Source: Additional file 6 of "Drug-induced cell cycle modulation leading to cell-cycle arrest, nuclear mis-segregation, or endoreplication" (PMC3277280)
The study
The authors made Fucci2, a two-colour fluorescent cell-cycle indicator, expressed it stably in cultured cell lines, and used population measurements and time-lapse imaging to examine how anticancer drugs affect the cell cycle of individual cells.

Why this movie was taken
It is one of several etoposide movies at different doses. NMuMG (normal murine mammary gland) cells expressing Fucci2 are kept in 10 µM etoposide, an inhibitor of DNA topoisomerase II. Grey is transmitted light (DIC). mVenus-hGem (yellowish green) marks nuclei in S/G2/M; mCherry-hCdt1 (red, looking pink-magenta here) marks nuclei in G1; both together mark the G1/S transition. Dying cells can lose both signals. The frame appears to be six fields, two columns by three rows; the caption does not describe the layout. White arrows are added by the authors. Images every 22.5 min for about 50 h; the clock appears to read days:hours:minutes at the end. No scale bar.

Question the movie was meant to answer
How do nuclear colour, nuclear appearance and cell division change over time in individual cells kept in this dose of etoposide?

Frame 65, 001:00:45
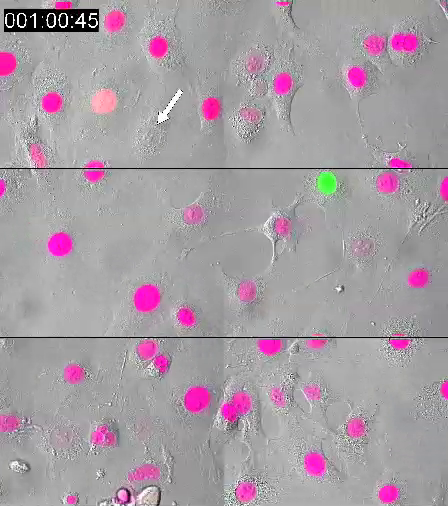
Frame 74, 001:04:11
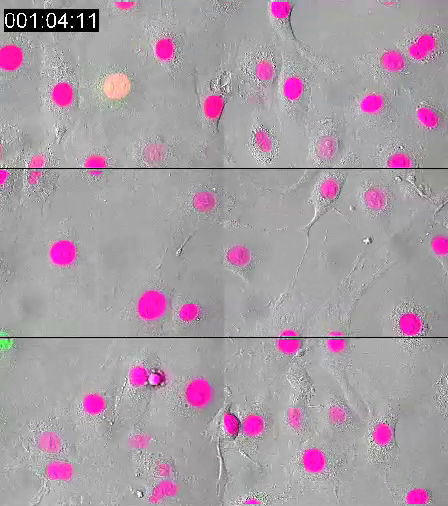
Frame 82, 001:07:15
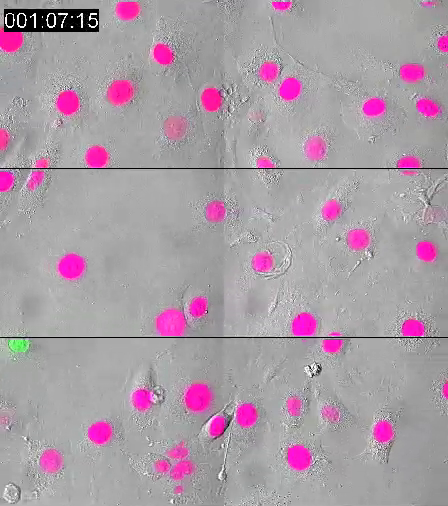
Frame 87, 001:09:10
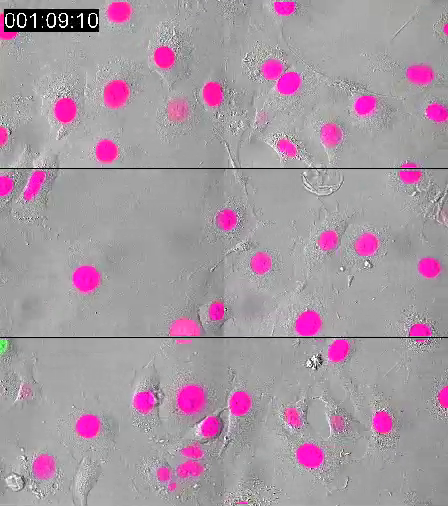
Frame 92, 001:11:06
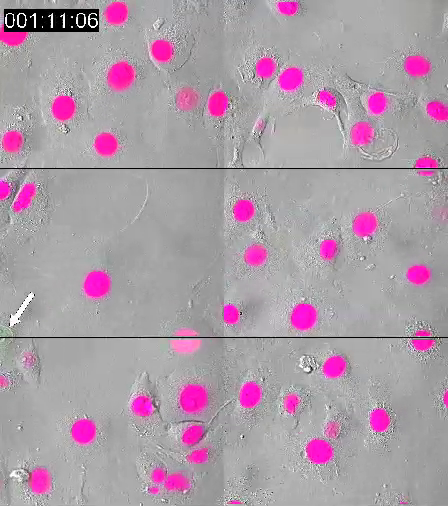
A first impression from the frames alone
Two of the three earliest mitosis-skipping cells regain hGem on top of hCdt1 many hours later, then lose it again. All three first switchers can be followed as large single hCdt1 nuclei. One becomes double-labelled by about 22:50, stays so until about 001:05:43 and reverts. A second begins near 001:07:15, peaks near 001:13:25 and falls back. The third shows no clear hGem to the end. The double state lasts far longer than the brief overlap of a normal G1/S passage, and hCdt1 never clears. Inference: APC/C-Cdh1 activity may sag in these cells, letting them start but not complete S phase with already replicated DNA. The staggered onsets would fit a slow, cell-autonomous event. Alternatively APC/C-Cdh1 weakens without any replication.

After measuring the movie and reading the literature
Cells that skipped division briefly switch back on
After a DNA-damaging drug made cells skip division, three of about 30 nuclei followed in one movie switched a "copying DNA" marker back on for about 6-9 hours and lost it again while their "resting" marker stayed bright; whether they copied any DNA was not tested.

What cannot be settled comes first: nothing in this movie measures DNA, so whether these cells start, finish or never begin replication is untested, and red is at the display ceiling.

NMuMG cells in 10 µM etoposide stall in G2, then lose the S/G2/M marker hGem and gain the G1 marker hCdt1 without dividing. The authors describe mostly a single round, and their scheme ends in a block at this dose. The question was whether two of the first three such cells later regain and lose hGem.

They do. From the arrowed switch, cell A is above half-maximum at frames 60-80 and cell B at frames 87-103, while C stays flat. In A only green changes, and equally red C shows none of it, so neither fading red nor bleed-through explains it. A third arrowed skipper, E, pulses at about frames 101-125. Starts are about 14, 25 and 24 h after G2 exit. An automatic census of 30, 30 and 31 tracks from three starting frames found these three and one false hit on a seam: 3 of about 30 nuclei, in one movie. Most lineages are untraced, so this is not a rate among skippers.

The simplest reading is a temporary loss of APC/C-Cdh1 activity, a second G1/S attempt that falls back. That is inference. Some evidence favours an incomplete attempt: nuclei never turn green, and A ends no larger than C (848 against 831 px at frame 102). Other evidence goes against it. B is larger than C both before and after its pulse. At 1 µM, one double-labelled nucleus kept bright red for about 9 h and then rounded as if entering mitosis. The pulse lengths resemble the paper's 9.3 h yellow-plus-green phase. A full second cycle with uncleared hCdt1 stays possible.

Two original arguments do not hold as stated. First G1/S overlaps in this drug also last hours, and one small red cell, P2, goes red to peach to red without turning green, so stalling may not be special to skippers. Staggered starts do not prove a cell-autonomous event.

The paper shows full second cycles at 1-3 µM. Its 10 µM 4C gallery contains a few pale double-labelled nuclei, unremarked and without time information. A 2025 study calls a similar G2-to-G1 collapse irreversible. What remains new is the reversed, partial hGem return in three cells: a new case of a known kind. EdU, live PCNA and raw intensities would decide it.

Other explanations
(1) Full second endocycle (4C to 8C), with hCdt1 too abundant to clear visibly. For: 10-12 h at 20% height in A and B; the 1 µM cell that rounded; saturated red. Against: A grows no more than C; the documented second cycles at 1-3 µM clear red. About 0.3. (2) APC/C-Cdh1 weakens, or hGem synthesis rises, with no replication. Not excluded; about 0.2. (3) Bleed-through, autofluorescence or scaling. Equally red C stays flat, and the signal starts at different times and reverses; 0.02. (4) Identity error. Continuous paths for A, B, E; 0.02. (5) Dying cells. A, B and C are intact at the end; the E track in a check ends at frame 129, still bright red; 0.02. The statement that the overlap far exceeds a normal G1/S passage is not supported: first G1/S overlaps in this drug also last hours (P1 about frames 33-52), and untreated overlap was not measured.

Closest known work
Nearest opened: PMC3277280 (source): same cells and drug, second endocycles in a few cells at 1-3 µM, red cleared and green gained. Left as new: at 10 µM, a partial hGem return on persisting hCdt1 that reverses (3 cells, one movie). PMC12316910 (opened, matched passages only): RPE1 FUCCI cells bypass mitosis after G2 damage into tetraploid G1, called irreversible once cyclins A and B are destroyed; same entry state, and no later transient geminin return in the passages read. Not opened, abstract openings only: PMC7999910 (Cdk4/6, pocket proteins and APC/C-Cdh1 in recovery from G1 damage), PMC7619399 (p53/p21 mitotic bypass under cyclin E stress), PMC5983510 (model: return to quiescence possible only until APC/C-Cdh1 inactivation). Four searches gave no paper with this pulse; they cover titles and abstracts only.

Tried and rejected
Bleed-through or scaling (C flat; R and B unchanged in A). Mis-tracking (paths inspected). Rounding at the pulse end of A and B (not seen; at 1 µM seen for one of two nuclei). Nuclear growth as proof of doubling: A matches C, B exceeds C before and after, so inconclusive; A's areas after about frame 103 are merged objects, and B's on the seam are discarded. Census hit at (36,155) rejected as a lobed pale nucleus on the seam. Weaker census values of 40-60 were not inspected or counted. The 1 µM movie was not used for a rate: its mixing line is offset and lineages are unknown.

